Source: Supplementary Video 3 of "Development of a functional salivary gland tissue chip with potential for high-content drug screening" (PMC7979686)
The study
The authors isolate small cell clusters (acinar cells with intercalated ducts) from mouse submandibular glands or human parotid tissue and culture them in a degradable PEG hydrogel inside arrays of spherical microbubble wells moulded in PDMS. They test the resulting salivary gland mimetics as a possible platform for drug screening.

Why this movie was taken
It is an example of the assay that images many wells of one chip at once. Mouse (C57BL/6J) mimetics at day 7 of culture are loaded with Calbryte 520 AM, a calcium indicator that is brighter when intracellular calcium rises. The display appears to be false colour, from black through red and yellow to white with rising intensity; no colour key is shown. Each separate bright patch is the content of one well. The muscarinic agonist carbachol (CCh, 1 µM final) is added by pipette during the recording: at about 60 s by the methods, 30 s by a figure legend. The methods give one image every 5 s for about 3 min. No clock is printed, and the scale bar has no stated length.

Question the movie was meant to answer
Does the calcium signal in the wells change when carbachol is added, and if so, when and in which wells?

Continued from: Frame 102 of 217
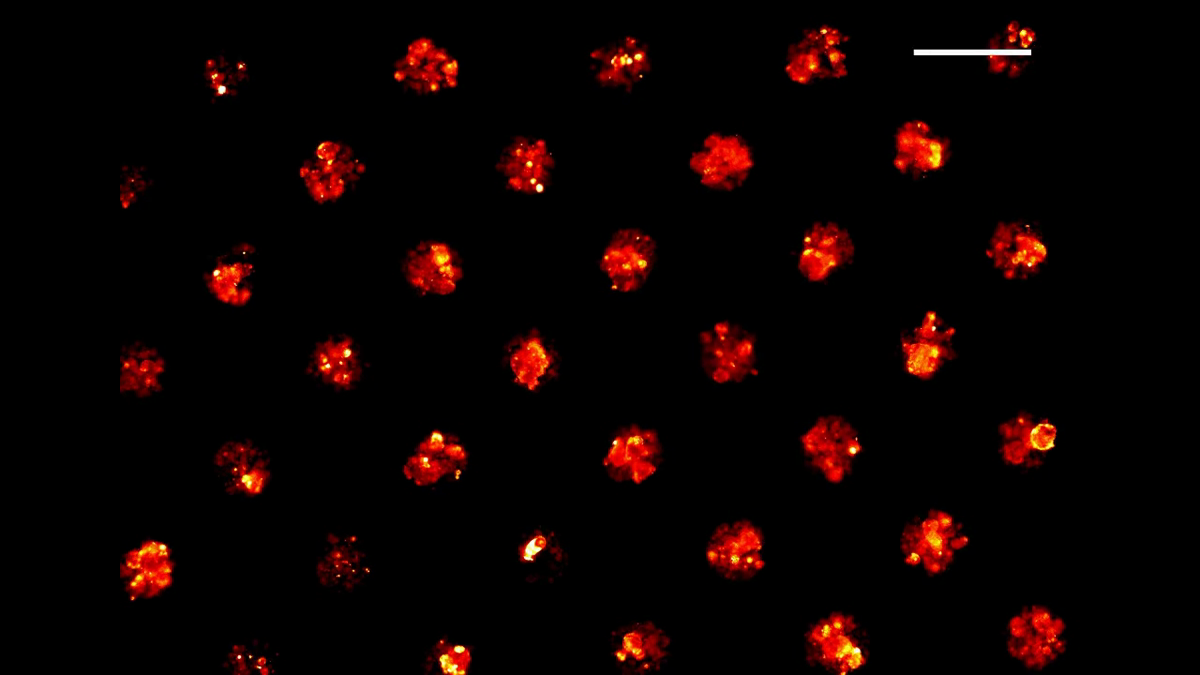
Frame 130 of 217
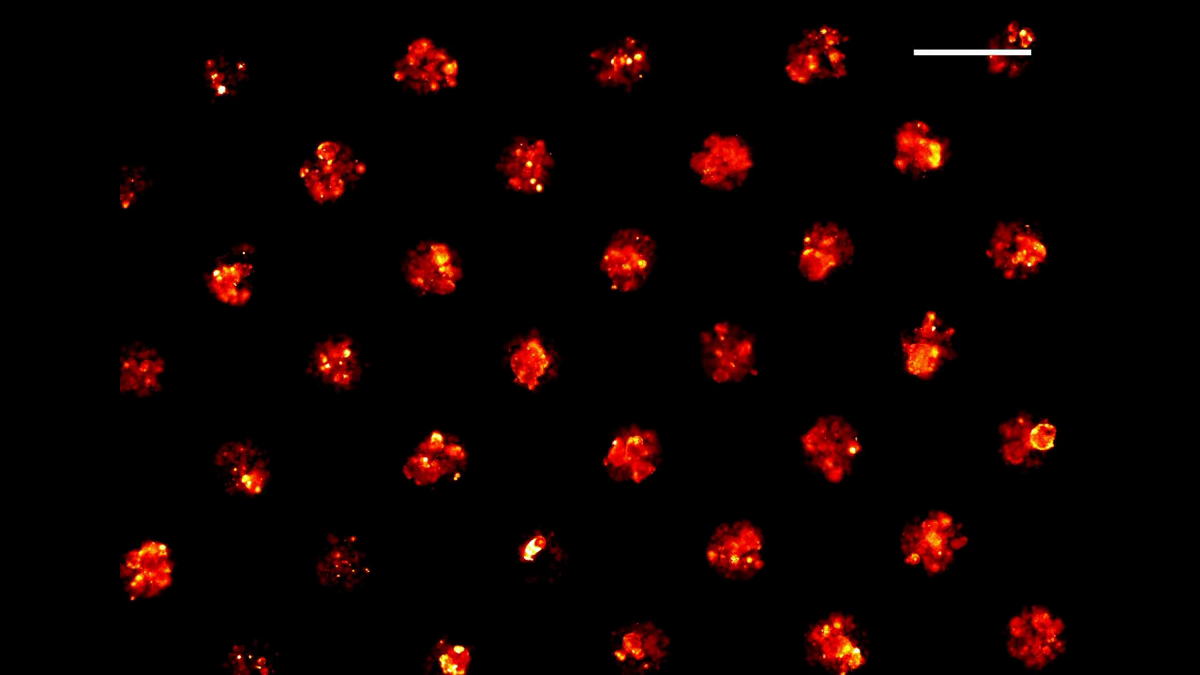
Many mimetics contain cells that keep oscillating while the array average settles near its pre-stimulus level. The protruding cell on the upper-left cluster flares again, about 44 frames after its previous flare, and a cell on the opposite side of that cluster fires in the same image. The arc-shaped cell there swells and fades over about ten images, and flank cells in the mid-left well and a cell in the half-cut edge well also fire. About seven cells or small groups rise per image, compared with less than one before carbachol.

Recurrence in the same cells, with silence between flares, fits repeated IP3-driven release and SERCA refilling far better than leak into damaged cells. Cells differ in rhythm and duration, so each probably sets its own balance of receptor drive, calcium entry and pumping.

The average falls by only about 4%, close to the baseline fading. Pre-stimulus brightness therefore does not prove resting calcium: continued dye loss could hide a low plateau supplied by Orai entry. This is near 108 s at 3 s per image or 180 s at 5 s.

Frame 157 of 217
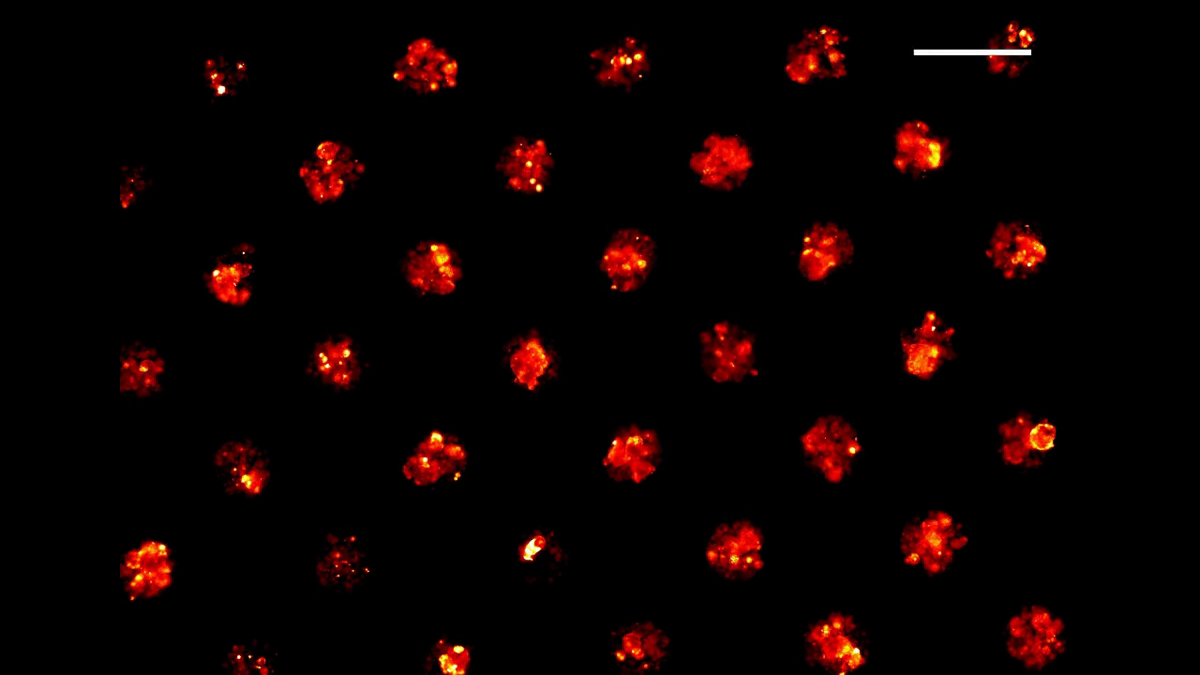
Single-cell calcium oscillations continue in most wells. In the half-cut well at the left edge, one interior cell or small group brightens from about two-thirds of the way through, peaks within two images and is already dimming at the end. In the well to its right, cells on the left flank fire just afterwards; one of them also fired in the previous interval. In an upper-row cluster one cell of the bright pair flares strongly and switches off again within four images, as it did after the main response, and a cell at the top of the cluster below rises and stays high for longer.

Fast rises, complete falls and repeats in the same cells fit IP3-driven release followed by pump clearance. They argue against calcium leaking into stressed cells, which should not reverse so cleanly. Neighbouring cells hold still, so movement or focus cannot explain the flares and gap-junction spread is not evident.

The array average falls only at about the bleaching rate, so the activity now lies in asynchronous cells that cancel out in a whole-well measurement.

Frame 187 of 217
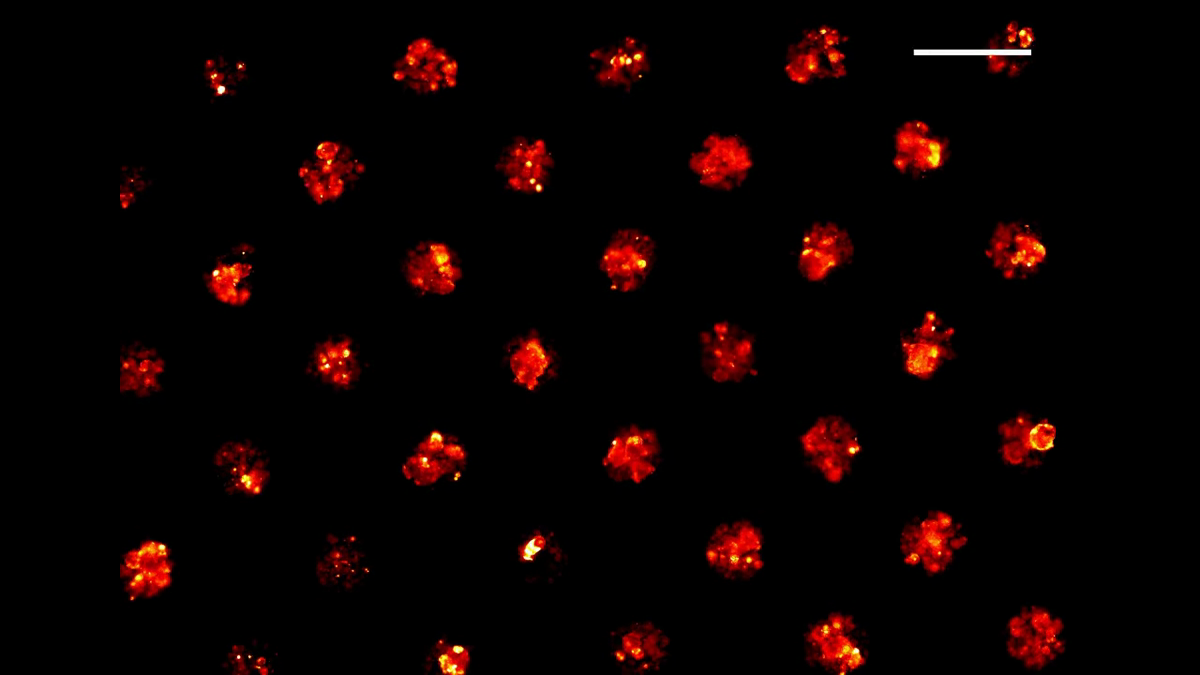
Cells go on firing in turn, and several repeat transients seen earlier. The left-flank cells in the mid-left well fall back, each flare having lasted only three or four images, and another cell there fires near the end. The cell in the half-cut edge well dims, then flares a second time. In the upper-left cluster the protruding cell flares first and a cell on the opposite side follows an image later; both have fired several times since the main response. A cell at the rim of the central cluster brightens near the end, and one in the cluster to its left fades.

Flares about 40 frames apart in the protruding cell, roughly 30 to 55 s on the two possible clocks, are a slow version of the baseline-returning oscillations of acinar cells under muscarinic drive. These cells were quiet before the carbachol response, so it is the likely trigger, although without untreated wells spontaneous activity cannot be ruled out. Opposite-side cells sometimes fire together and sometimes not, so their timing does not show coupling.

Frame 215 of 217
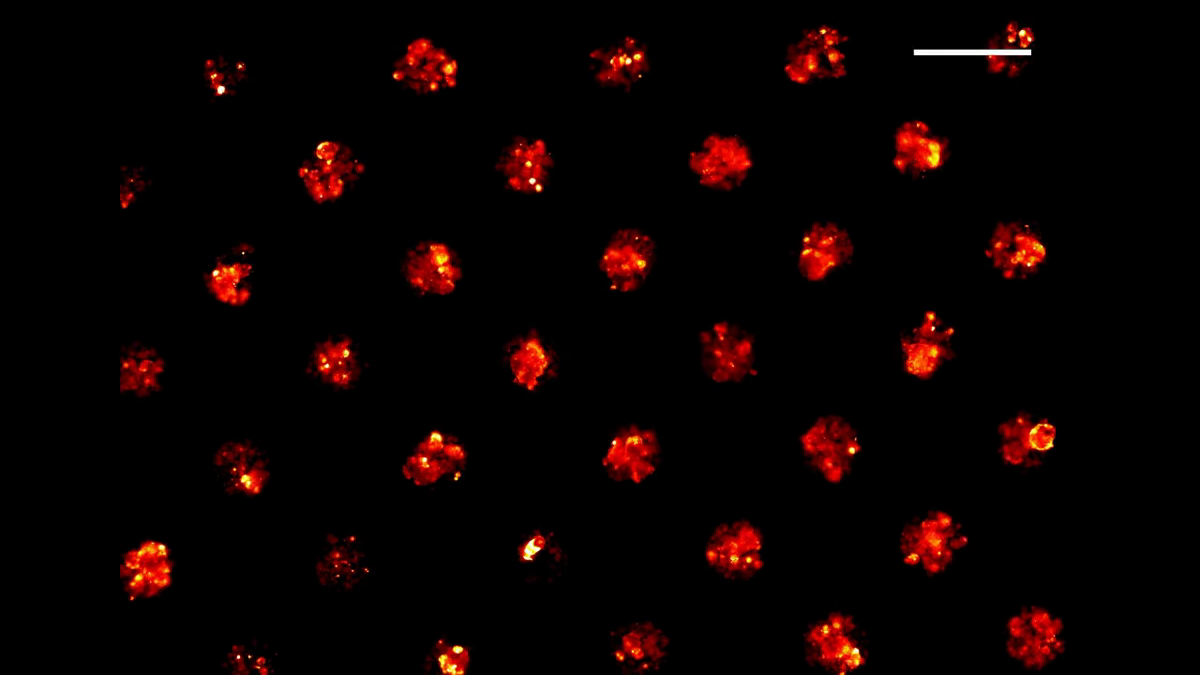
Single cells keep firing calcium transients in about two-thirds of the wells, with no sign of running down: about eight rises appear per image, at least as many as soon after the peak. In a sparse well at the left edge one cell more than doubles its signal and then recovers. In the upper-left cluster the protruding cell flares again and the arc-shaped cell brightens, then partly fades. In the next cluster along that row, one cell of the bright pair rises and stays high for several images while its partner barely changes, and a flank cell in a top-row cluster lights up near the end.

Sustained and brief rises side by side fit repeated IP3-driven release, with calcium entry and pump clearance balanced differently in each cell. Neighbours usually do not follow, so coordinated gap-junction spread is not evident.

The array-wide carbachol peak is long past, and the average continues its slow loss. Continued receptor drive probably maintains these oscillations, because the same preparation showed almost none beforehand. Untreated wells or atropine would be needed to separate them from spontaneous firing.

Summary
Carbachol should occupy acinar muscarinic receptors (M3, M1), drive Gq, phospholipase C and IP3, and release stored calcium, which Calbryte reports. In native glands, store-operated entry then sustains the rise, and calcium-activated TMEM16A channels drive chloride and water secretion. The movie holds about 61 separate images: 3 s apart if it spans 3 min, or 5 s apart if the stated interval holds, so absolute times are uncertain.

The mimetics were nearly silent at first, fading by about 1% per ten frames. A probable pipette shadow (frames 23 to 26) and a brief one-sided blur (frame 31) preceded the response. Cells then lit up in 25 wells at frame 34, and 33 of 35 wells brightened at frame 38. The array peaked about one third above its pre-stimulus level near frame 45 and lost half of that excess by about frame 65, too fast for bleaching, so probably through SERCA and plasma-membrane pumps. From the falling phase to the end, individual cells fired repeated, asynchronous transients. The whole follows the peak and later oscillations described for carbachol-treated mouse submandibular acini (PMC6706108).

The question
Yes: the calcium signal rises in nearly every well. Peak gains exceed 10% in 31 of 35 wells and reach 57%, with a median near 35%. Onset is at frame 34, or 27 s on the 3 s clock and 45 s on the 5 s clock. The centre and right lead, and wells at the left edge lag by one or a few images. A few sparse wells show almost no overall rise, and one only fades. The onset follows the probable pipette shadow (18 s or 30 s), so the legend's 30 s fits either clock roughly, while no array-wide rise begins at 60 s on either. Carbachol is the likely cause. Without an addition mark or vehicle control, a mechanical effect of adding fluid is not formally excluded, but blur alone cannot explain focal, sustained brightening with outlines in place.

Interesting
1. Single cells oscillate after the peak. About seven rises appear per image from frame 60 onward, against less than one before the response, and at least 36 places fire three or more times. One protruding cell fires five times, about 33 to 45 frames apart. I am confident of the repeats and fairly confident that carbachol drives them, although the baseline was short. Atropine, untreated wells and calcium-free medium would test it.

2. Neighbouring cells keep different timing: some peak at frame 38 and fade as others join at frame 48. This could mean uneven receptor expression, mixed acinar and duct cells, or weak gap-junction coupling after a week in culture. I am sure of the asynchrony, not its cause. Faster confocal imaging with carbenoxolone, then staining for M3, acinar and duct markers, would test it.

3. The final signal averages only about 7% below its pre-stimulus level, whereas two sparse, unresponsive wells lose about a quarter. Responding cells may therefore hold a low plateau fed by Orai entry, hidden by bleaching. My confidence is low, because sparse cells may lose dye differently. A ratiometric indicator with an Orai blocker would test it. The rimmed sphere rises and falls with the rest without changing outline, so it is probably living cells, perhaps around a lumen.

